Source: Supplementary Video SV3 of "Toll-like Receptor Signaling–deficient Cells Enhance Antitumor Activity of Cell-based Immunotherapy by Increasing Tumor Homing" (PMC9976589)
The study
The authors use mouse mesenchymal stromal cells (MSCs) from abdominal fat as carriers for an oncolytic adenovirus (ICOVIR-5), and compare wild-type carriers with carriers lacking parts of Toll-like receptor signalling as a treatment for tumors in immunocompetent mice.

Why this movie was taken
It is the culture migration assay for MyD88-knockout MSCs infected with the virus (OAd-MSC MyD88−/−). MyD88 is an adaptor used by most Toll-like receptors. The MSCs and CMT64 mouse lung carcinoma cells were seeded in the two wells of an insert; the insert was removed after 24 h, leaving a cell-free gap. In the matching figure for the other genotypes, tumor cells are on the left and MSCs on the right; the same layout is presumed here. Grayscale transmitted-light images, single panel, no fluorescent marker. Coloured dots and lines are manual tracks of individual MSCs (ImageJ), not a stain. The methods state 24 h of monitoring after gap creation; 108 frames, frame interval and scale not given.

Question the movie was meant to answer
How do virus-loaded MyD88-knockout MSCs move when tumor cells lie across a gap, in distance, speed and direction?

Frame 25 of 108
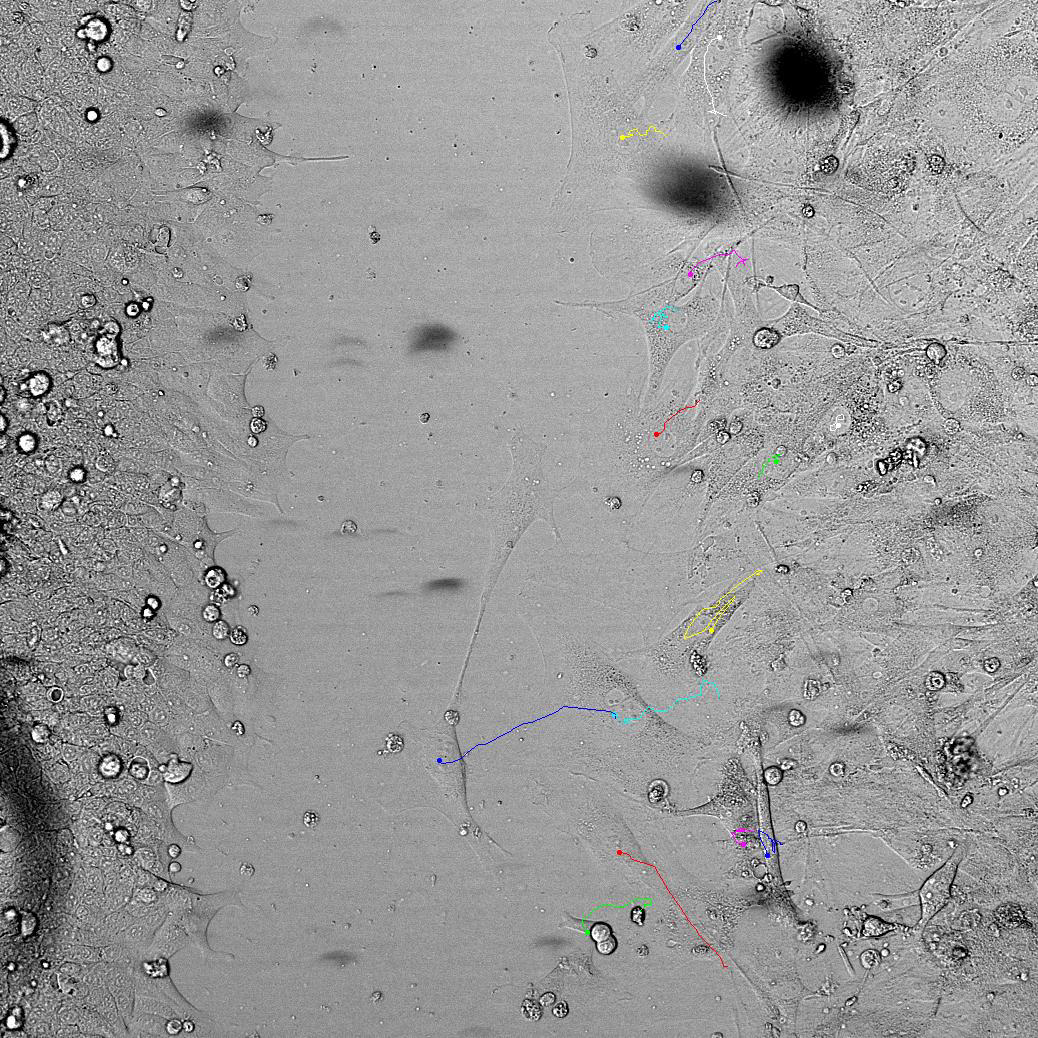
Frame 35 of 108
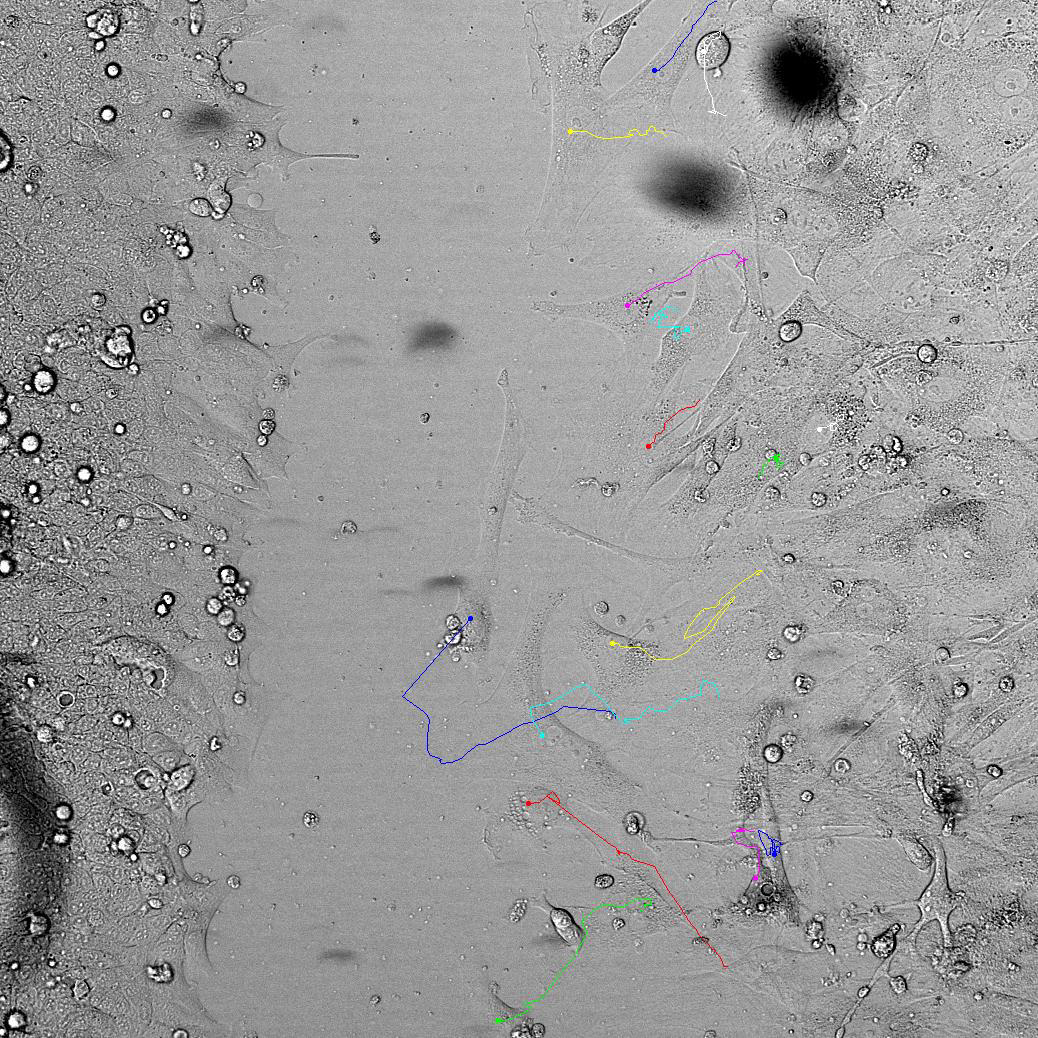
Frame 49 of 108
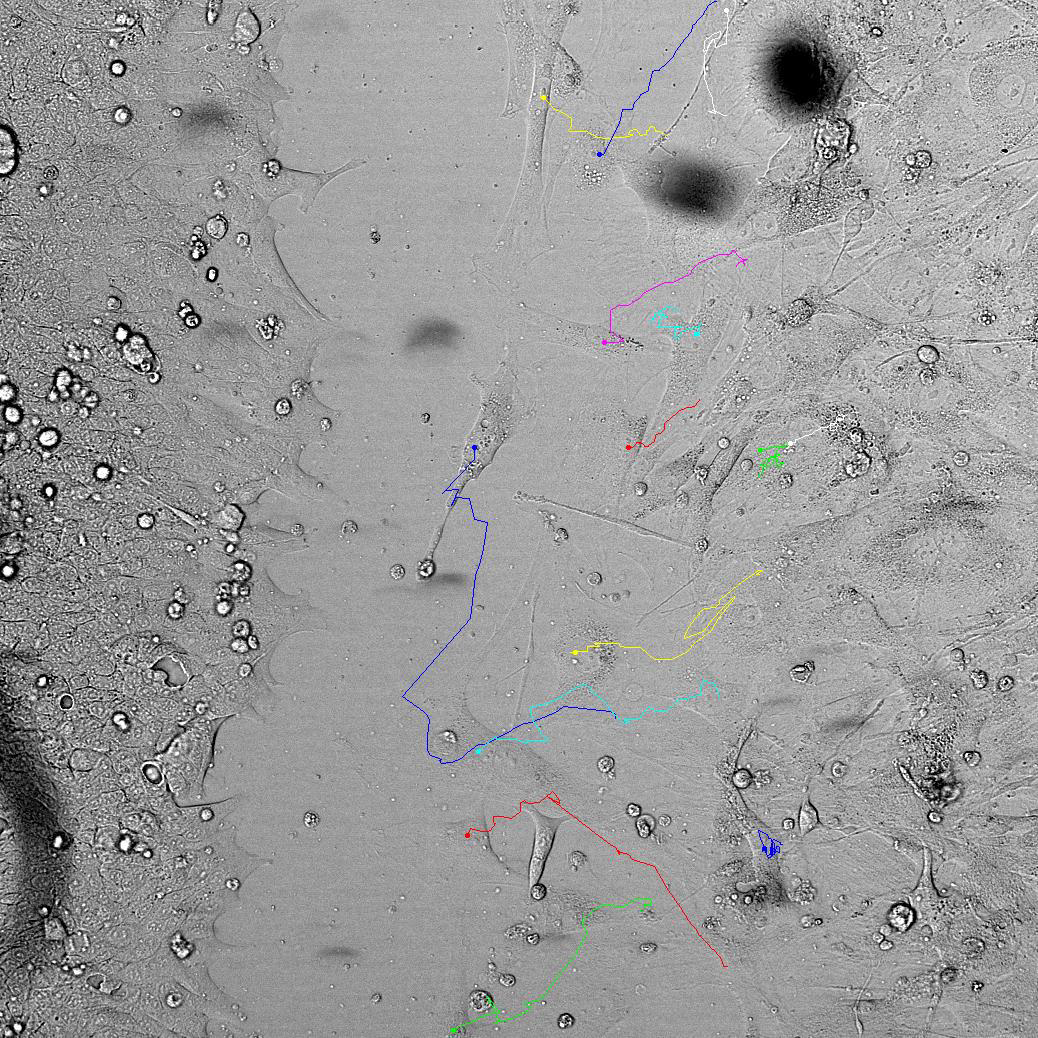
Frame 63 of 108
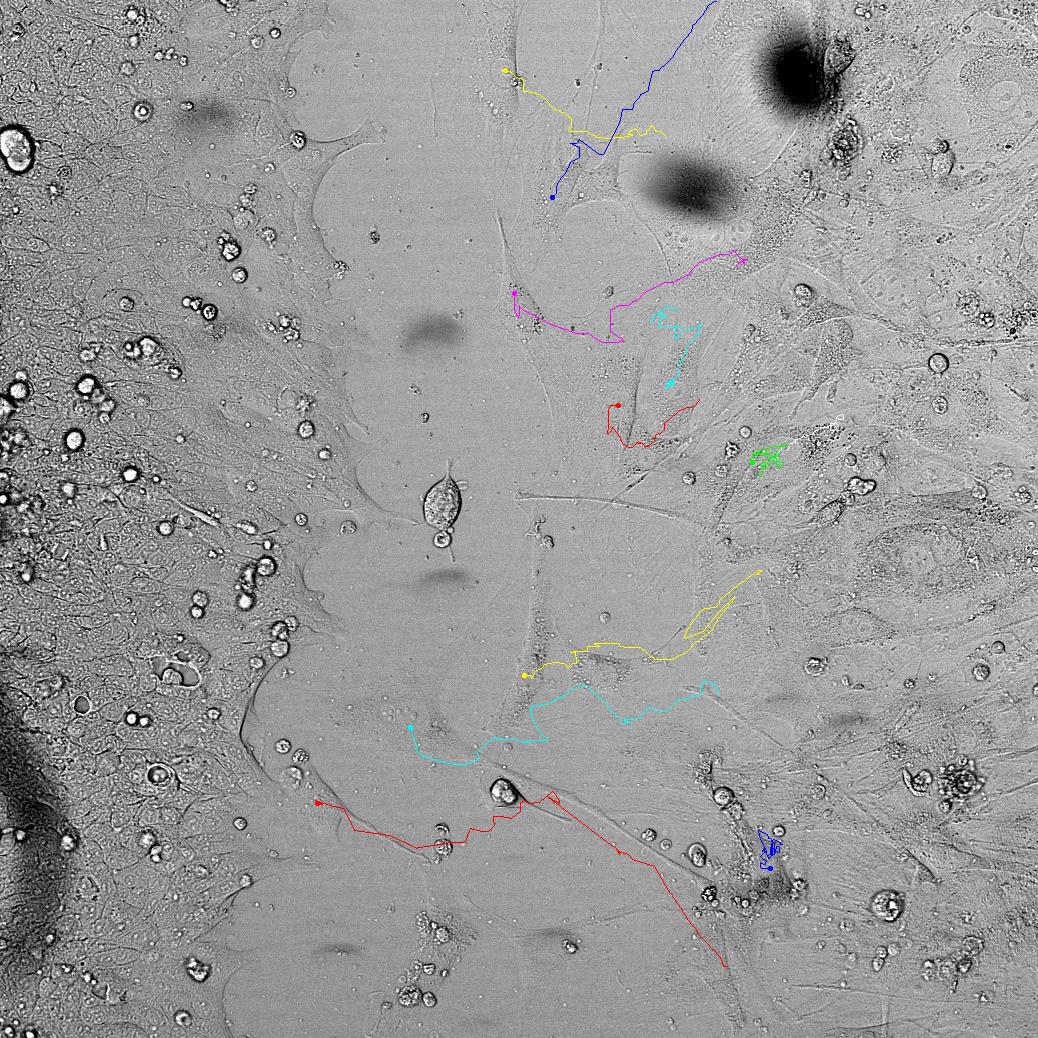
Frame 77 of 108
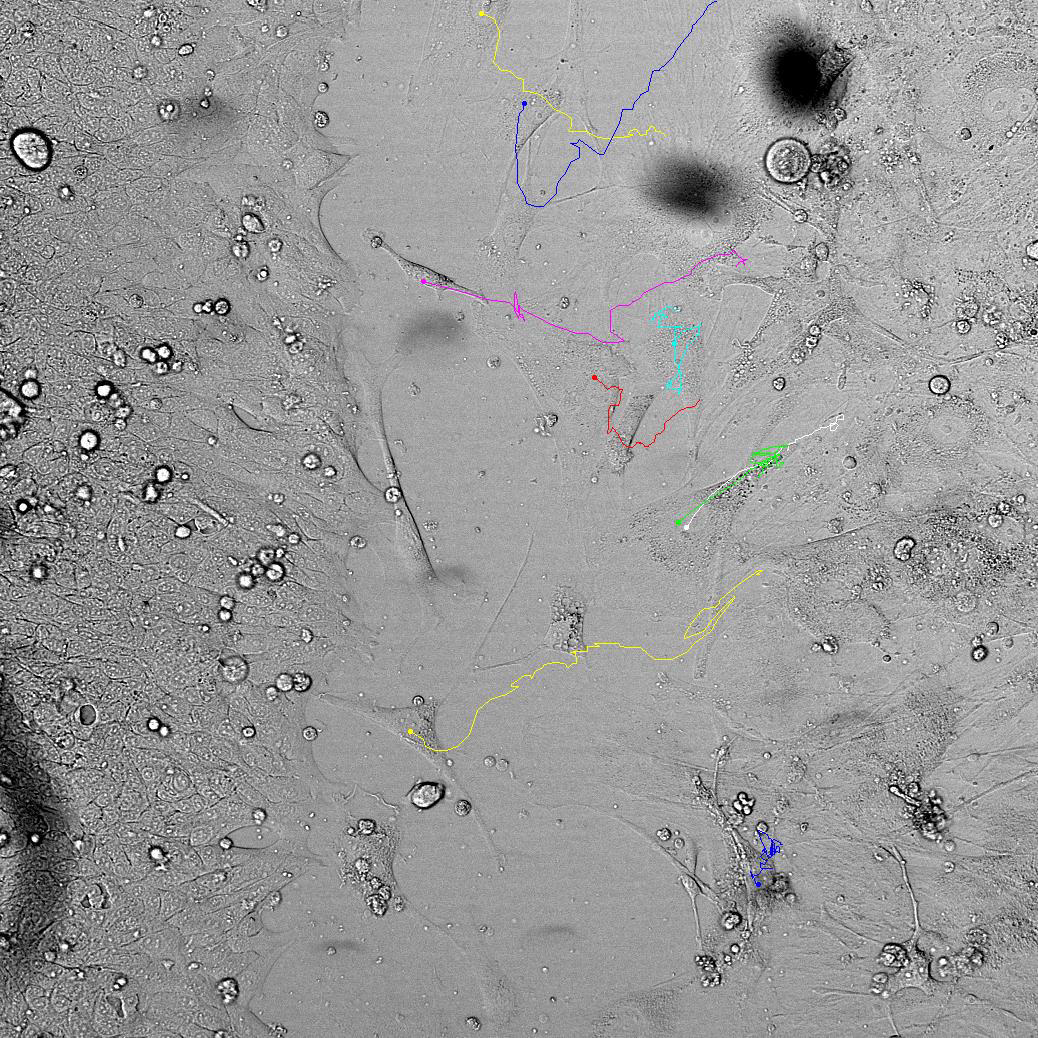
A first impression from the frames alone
Successive carriers pass through nearly the same spot: possible trail-following. Frames: the leader turns at one place in the gap around frames 25-31. A lower front MSC reaches the same place around frames 52-56, and the spindle MSC reaches it around frame 74. From there the latter two take similar routes to the tumor edge, roughly 15-20 frames apart. The notes treat these cells as independent individuals. Known: migrating cells can leave matrix, retraction fibres or migrasomes that guide followers, and the leader lost a tail near this place shortly before its reversal. Inference: the leader may have conditioned a path, so later 'directed' tracks would not be independent tests of tumor attraction. Chance, crowding or a substrate feature could also explain three overlaps.

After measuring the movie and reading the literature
Later stromal cells reuse earlier cells' gap paths
In one migration movie three different virus-carrying stromal cells cross nearly the same point in turn, and one of them then moves along the line where the tail of the cell before it had lain, but the overlap is only borderline above chance, no lasting trail is visible, and whether one cell guided the next was not tested.

Whether one carrier guides another was not tested and cannot be in these unlabelled images. What can be checked is the path overlap, and it is there. Three of eight measured tracks pass one spot in the gap: the leader at frame 25, cyan at 56, yellow at 74, all within 10 px. Drift is about a pixel. They are separate cells, typically 119-224 px apart, and yellow shows no identity switch in the frames viewed. Cyan and yellow then share a route; red ends in the same bay on its own path.

Is it more than chance? Of the three pairs, cyan after the leader exceeds all 81 shifted or mirrored copies, yellow after cyan is matched by 4 of 81, and yellow after the leader shows no excess. The pooled test is below 0.05 for only one of three shift sizes (p 0.04-0.09), and it includes a track of doubtful identity. The pairs were chosen after being seen, among 56 possible, without correction. Four of four crossers measured head 20-28 degrees up-left, two with no measured predecessor on their paths, so a shared heading needs no trail; the rough nearest-edge direction does not fully explain it either, missing by 10-23 degrees.

One of the two follower pairs shows a candidate cause. In frames 62-68 yellow's lower end overlaps cyan's tail, a strand then spans from the tumor edge to yellow, and yellow moves along about that line. That is one event, and the tail and yellow's own process cannot be separated. In the other pair no contact was seen, and no residue either; the leader's lower tail leaves with the cell. I therefore put contact-aided ordinary migration at 45%, plain chance with common geometry at 38%, and a deposited trail at 10%.

Of two other movies, TLR4-/- has one lagged overlap of distinct cells without a null test, and WT was not measured for this. Their tightest bundles stay 11-14 px apart frame by frame and look like one cell tracked repeatedly.

Figures 3 and 6 of the source were opened: tracks are pooled from a common origin, and overlap is not discussed in the passages read. The nearest opened papers report contact-dependent collective MSC migration to tumor cells and fibroblast tracks that steer cancer cells. What is left is one instance of a known kind of behaviour, and a caution about treating these tracks as independent.

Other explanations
1. Chance with a shared front and target, no interaction, about 38%. For: neighbouring starts (y=718, 695); 4 of 4 crossers measured share a heading; pooled p 0.04-0.09; post hoc choice among 56 ordered pairs. Against: cyan after blue exceeds all 81 copies. Also against a simple 'nearest edge' version: headings differ from the rough nearest-edge direction by 23 degrees for yellow (21 against -2), 18 for magenta (20 against 2), 11 for cyan and 10 for red (edge estimate unreliable).
2. Trail left by the leader (matrix, retraction fibres, migrasomes), the first reader's reading, about 10%. For: 1 of 2 pairs with blue as leader (cyan after blue) overlaps above its null without visible contact. Against: the other (yellow after blue) does not; no residue visible; the leader's lower tail moves off with the cell in frames 30-34; cyan leaves blue's path after the turn. Unlabelled images could miss a thin trail.
3. Fixed substrate feature, about 7%. For: 3 of 8 tracks at one spot. Against: no mark seen there; weak evidence.
4. Same cell tracked repeatedly, or identity swap: not supported for these three cells; apparent in other bundles.

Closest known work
Nearest opened: PMC10784548 (passages): MSCs migrate collectively toward breast tumor cells through N-cadherin/alpha-catenin/ZO-1 contacts. Same: MSC-MSC contact in tumor-directed migration. Differs: knockdown and junction data, no follower reusing one path.
PMC10431708 (opened, passages): migrating fibroblasts leave membranous tracks that cancer cells adhere to and follow; beta5-integrin-positive tracks are also produced by mesenchymal stem cells. Differs: labelled tracks, cancer-cell followers; here no residue is seen.
Abstracts only: PMC8257581 (self-made spatial memory), PMC9926842 (MSC migrasomes), PMC7213982 (contact following of locomotion in Dictyostelium), PMC3367809 and PMC10198726 (follow-the-leader and fibronectin models in neural crest).
Left as new: only this instance, one sequence of three virus-loaded MSCs with one tail-contact event. No new mechanism.

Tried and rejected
Stage drift: rejected. Yellow identity switch near frames 54-60, suspected in a check: rejected. Same cell tracked twice: rejected for the three cells. Yellow on blue's trail: no excess. Lost tail left as a marker: not seen. Red2 after magenta, 0.51, 3 of 81 copies as high: not used as support because red2 jumps about 80 px around frames 84-88, but it was left in the pooled test, which was not rerun without it. Blue top after yellow top, 0.16 against null 0.15: no excess. Blue's linking needed a 102 px step after frame 34, beyond the shared spot. Carcinoma-edge detection failed at frame 86 and is rough elsewhere. TLR4-/- magenta/white bundle: possible identity jump, not counted. In the main movie a green and a white track run together on what looks like one cell; by eye, not measured. WT distinct-cell test not completed. Not done: tail-contact count in other movies, multiple-comparison correction, null for TLR4-/-.

